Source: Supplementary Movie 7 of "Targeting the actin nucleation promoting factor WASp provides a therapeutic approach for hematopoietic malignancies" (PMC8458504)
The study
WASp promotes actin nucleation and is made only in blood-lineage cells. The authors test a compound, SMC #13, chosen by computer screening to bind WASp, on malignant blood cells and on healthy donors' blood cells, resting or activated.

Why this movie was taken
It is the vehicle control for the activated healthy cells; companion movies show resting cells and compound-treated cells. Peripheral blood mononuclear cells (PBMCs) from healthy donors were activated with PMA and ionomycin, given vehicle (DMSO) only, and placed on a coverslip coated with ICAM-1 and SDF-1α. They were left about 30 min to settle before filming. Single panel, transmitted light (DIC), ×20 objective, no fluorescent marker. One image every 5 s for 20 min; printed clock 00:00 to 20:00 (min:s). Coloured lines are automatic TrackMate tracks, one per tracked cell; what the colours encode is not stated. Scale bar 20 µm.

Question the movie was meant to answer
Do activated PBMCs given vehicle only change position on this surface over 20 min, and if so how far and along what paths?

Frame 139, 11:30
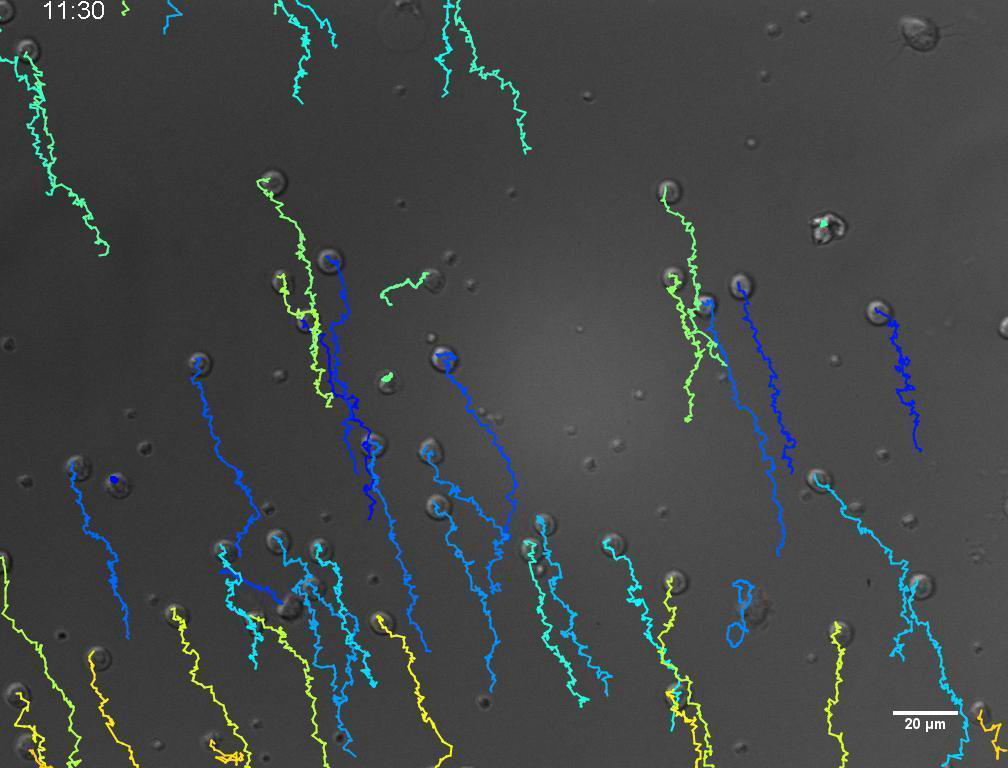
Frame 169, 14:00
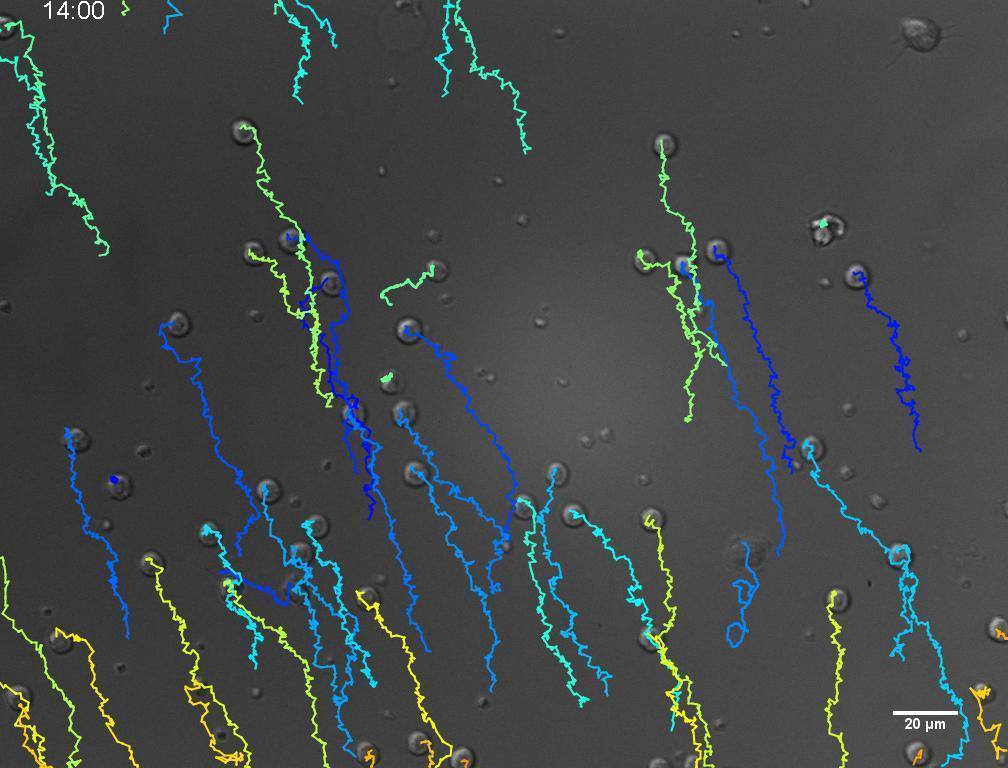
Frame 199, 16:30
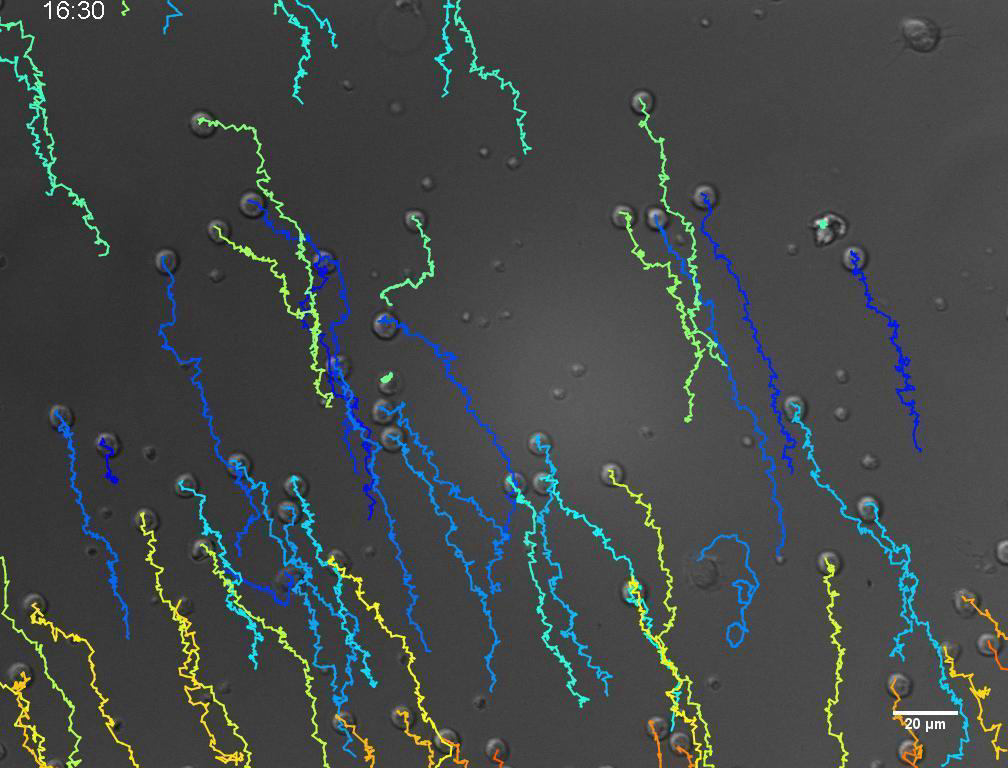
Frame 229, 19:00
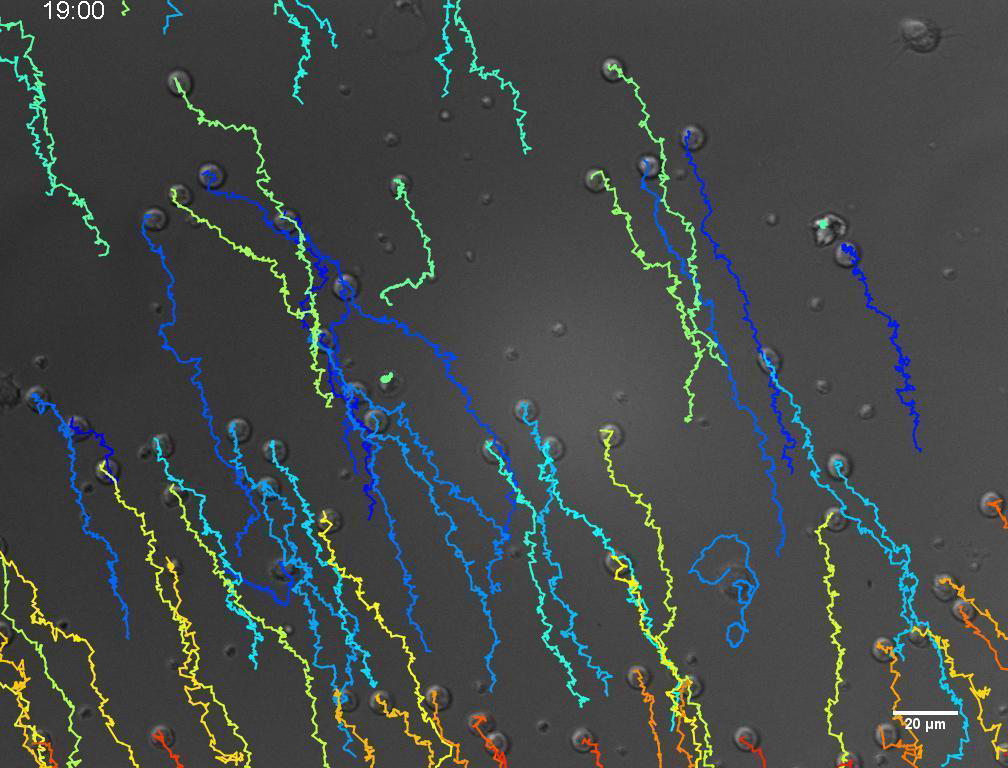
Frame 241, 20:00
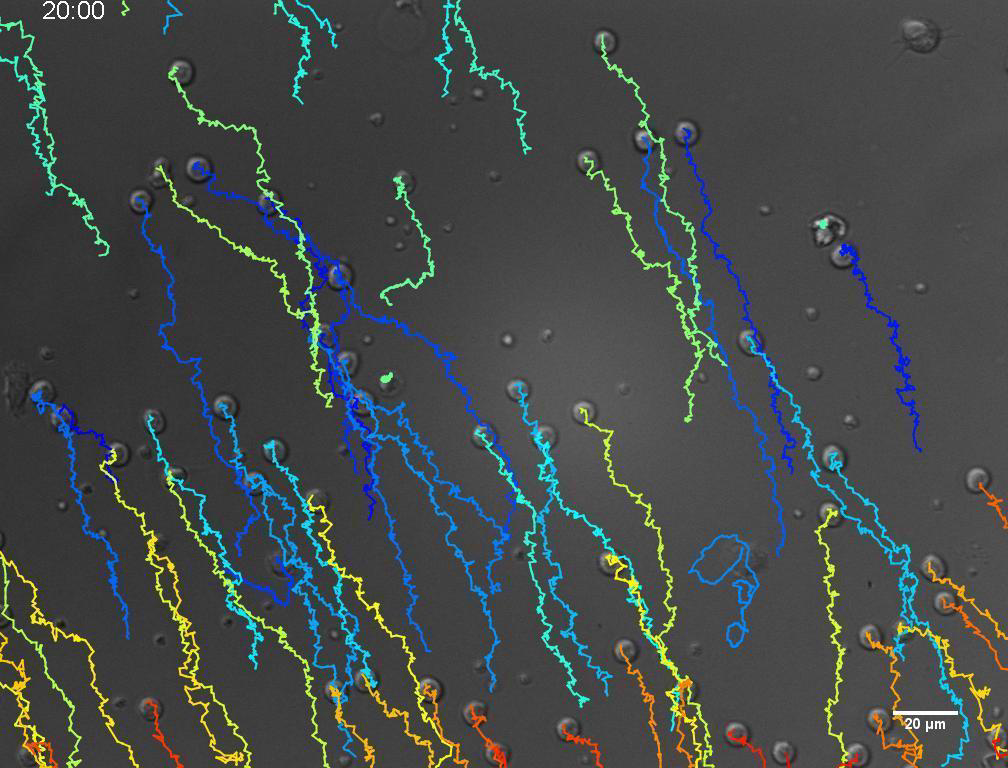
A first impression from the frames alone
The drift looks too weak to break adhesion bonds, so stalls and releases may report spontaneous or cell-controlled unbinding. My notes said cells 'gave way' under flow. Stokes drag on an 8 µm sphere in water at about 5 µm/min is only about 6 fN, perhaps several-fold more near a wall. That is far below the piconewton forces usually needed to load integrin bonds, so one intact LFA-1/ICAM-1 bond should hold a cell. Cells that keep free-like zigzags are then probably unbonded most of the time, and stall durations approximate adhesion lifetimes set by bond kinetics or integrin inactivation. The lower-left cell held for 15 min and then left without spreading or any visible push, which suits loss of contacts better than tearing. Stall time could then be a better adhesion readout than track length. The stalls are seen; the force is an estimate and the mechanism is inferred.

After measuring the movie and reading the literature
Drifting lymphocyte stalls match chance Brownian pauses
The drag carrying these white blood cells is only about 9 femtonewtons, probably too weak to break adhesion bonds, but the 2-minute pauses counted here are about as many as Brownian jiggling alone would give, so pause length by itself is not a measure of adhesion; only two cells were seen to hold on and then leave.

What cannot be shown comes first: no imposed flow, ICAM-1-free coating, LFA-1 blockade or contact imaging exists in these files, so the molecular cause of any hold or release is untested.

Force. I tracked the cells independently of the printed tracks. In 41 of 44 tracks the cell moves, at a median 4.9 µm/min, with D = 0.0385 µm²/s at lags from 30 to 180 s. The Einstein relation gives a drag of about 9 fN without assuming viscosity or wall height. Small particles in the same field drift no faster than the cells (57 tracks). By standard bond physics such a force cannot noticeably speed the rupture of an integrin bond (inference). This part of the first reader's idea stands.

Stalls. Ten 2-min stalls occur, three of them in one crawling cell; drift plus diffusion predicts about nine. The named middle cell wanders 1.65 µm rms during its stall, inside the range of simulated chance stalls and outside that of held motion. Inserted segments of held motion were found 400 of 400 times. Four companion movies show no excess of stalls by the same test. Three results go the other way. The middle cell's D falls to 0.0096 in its stall, below the simulated range, so a weak contact there is possible. With D set to 0.03 the null falls to six stalls (P 0.07). And tether-like windows do occur in the three PBMC companion movies (6, 7 and 20 runs), so true holds exist there; no matched null was run for them. Stall time alone is therefore a poor adhesion readout, but jitter during the stall may separate held from free cells. Holds up to 15 s are unsafe because 35 images are repeats.

Releases, two cells only. The lower-left cell is held for 14 min, shifts at about 14:20 and leaves from about 14:45, turning from flat and dim to round and bright, with no tracked cell within about 19 µm. A second, flattened cell crawls across the drift, rounds and is carried away at about the same time. Loss of contact by the cell fits better than tearing, but the near-simultaneity leaves a shared disturbance possible.

Wider point. D matches in activated vehicle, activated compound-treated and resting vehicle movies, while drift differs about fourfold between the two activated ones. The resting compound-treated and CLL movies match only after rescaling, as scale bars are inconsistent. The paper treats displacement as migration; I found no mention of drift in the passages, Figs. 3 and 4, or review file examined. One field per condition was seen, so this does not extend to the pooled data. No paper other than the source was opened.

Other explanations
1. Most stalls are adhesion lifetimes (first reader): about 0.1. Against: 10 runs vs about 9 expected; free-size wander. For: low D in the middle cell's stall; null with D 0.03 gives P 0.07; true tether-like windows in companion movies.
2. Flow much faster than cells, so drag is underestimated: about 0.1. Against: 57 free small-particle tracks average about 3.4 µm/min, cells 4.7. Limit: short tracks, unknown height.
3. Active crawling explains the population drift: about 0.03. Against: round cells, parallel paths, lag-independent D. One cell does crawl.
4. Sliding on a tilted slide: about 0.1. Against: small particles nearly keep pace; tracks bend together.
5. A shared flow pulse caused both releases: about 0.25, not tested.
6. Repeated frames cause the stalls: rejected for 2-min stalls, real for holds up to 15 s.

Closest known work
Nearest paper opened: the source, PMC8458504 (by passages). Same movies; it measures displacement as migration. Left as new: the drag estimate, the stall-versus-Brownian test and the timing of two releases.
Not opened, known from title and opening only: PMC5059681 (laminar-flow chamber, bond formation of surface-linked molecules; imposed flow). PMC8826073 (LFA-1/ICAM-1 bonds by optical tweezers). PMC7013535 (catch-bond adhesion model in shear). PMC6527389 (T cells crawl upstream on ICAM-1 under flow; active, not passive).
Five searches returned no paper testing stalls of drifting lymphocytes against a Brownian null; too few to claim absence in print.

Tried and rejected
Inpainting the coloured tracks failed; replaced by masked correlation. Stall length as an adhesion readout: not supported in this movie; a jitter-based criterion would be needed. Push by a neighbouring cell at release: none near. Stage drift: rejected (the clump reference was unreliable). My tracker lost the lower-left cell for much of frames 196-235. NHL tracking did not finish. The rms null was simulated only for the main movie's drift, so the companion tether-like windows have no matched null; slow drift in Movie 8 would raise it. Scale: bars do not scale with image size across movies; Movie 6 D 0.0688 and CLL D of about 0.014-0.016 become about 0.039 and about 0.032-0.037 if rescaled to Movie 7 pixel size (my arithmetic), so as printed they disagree with the shared D. Absolute micrometres are uncertain; the force changes only in proportion to scale.

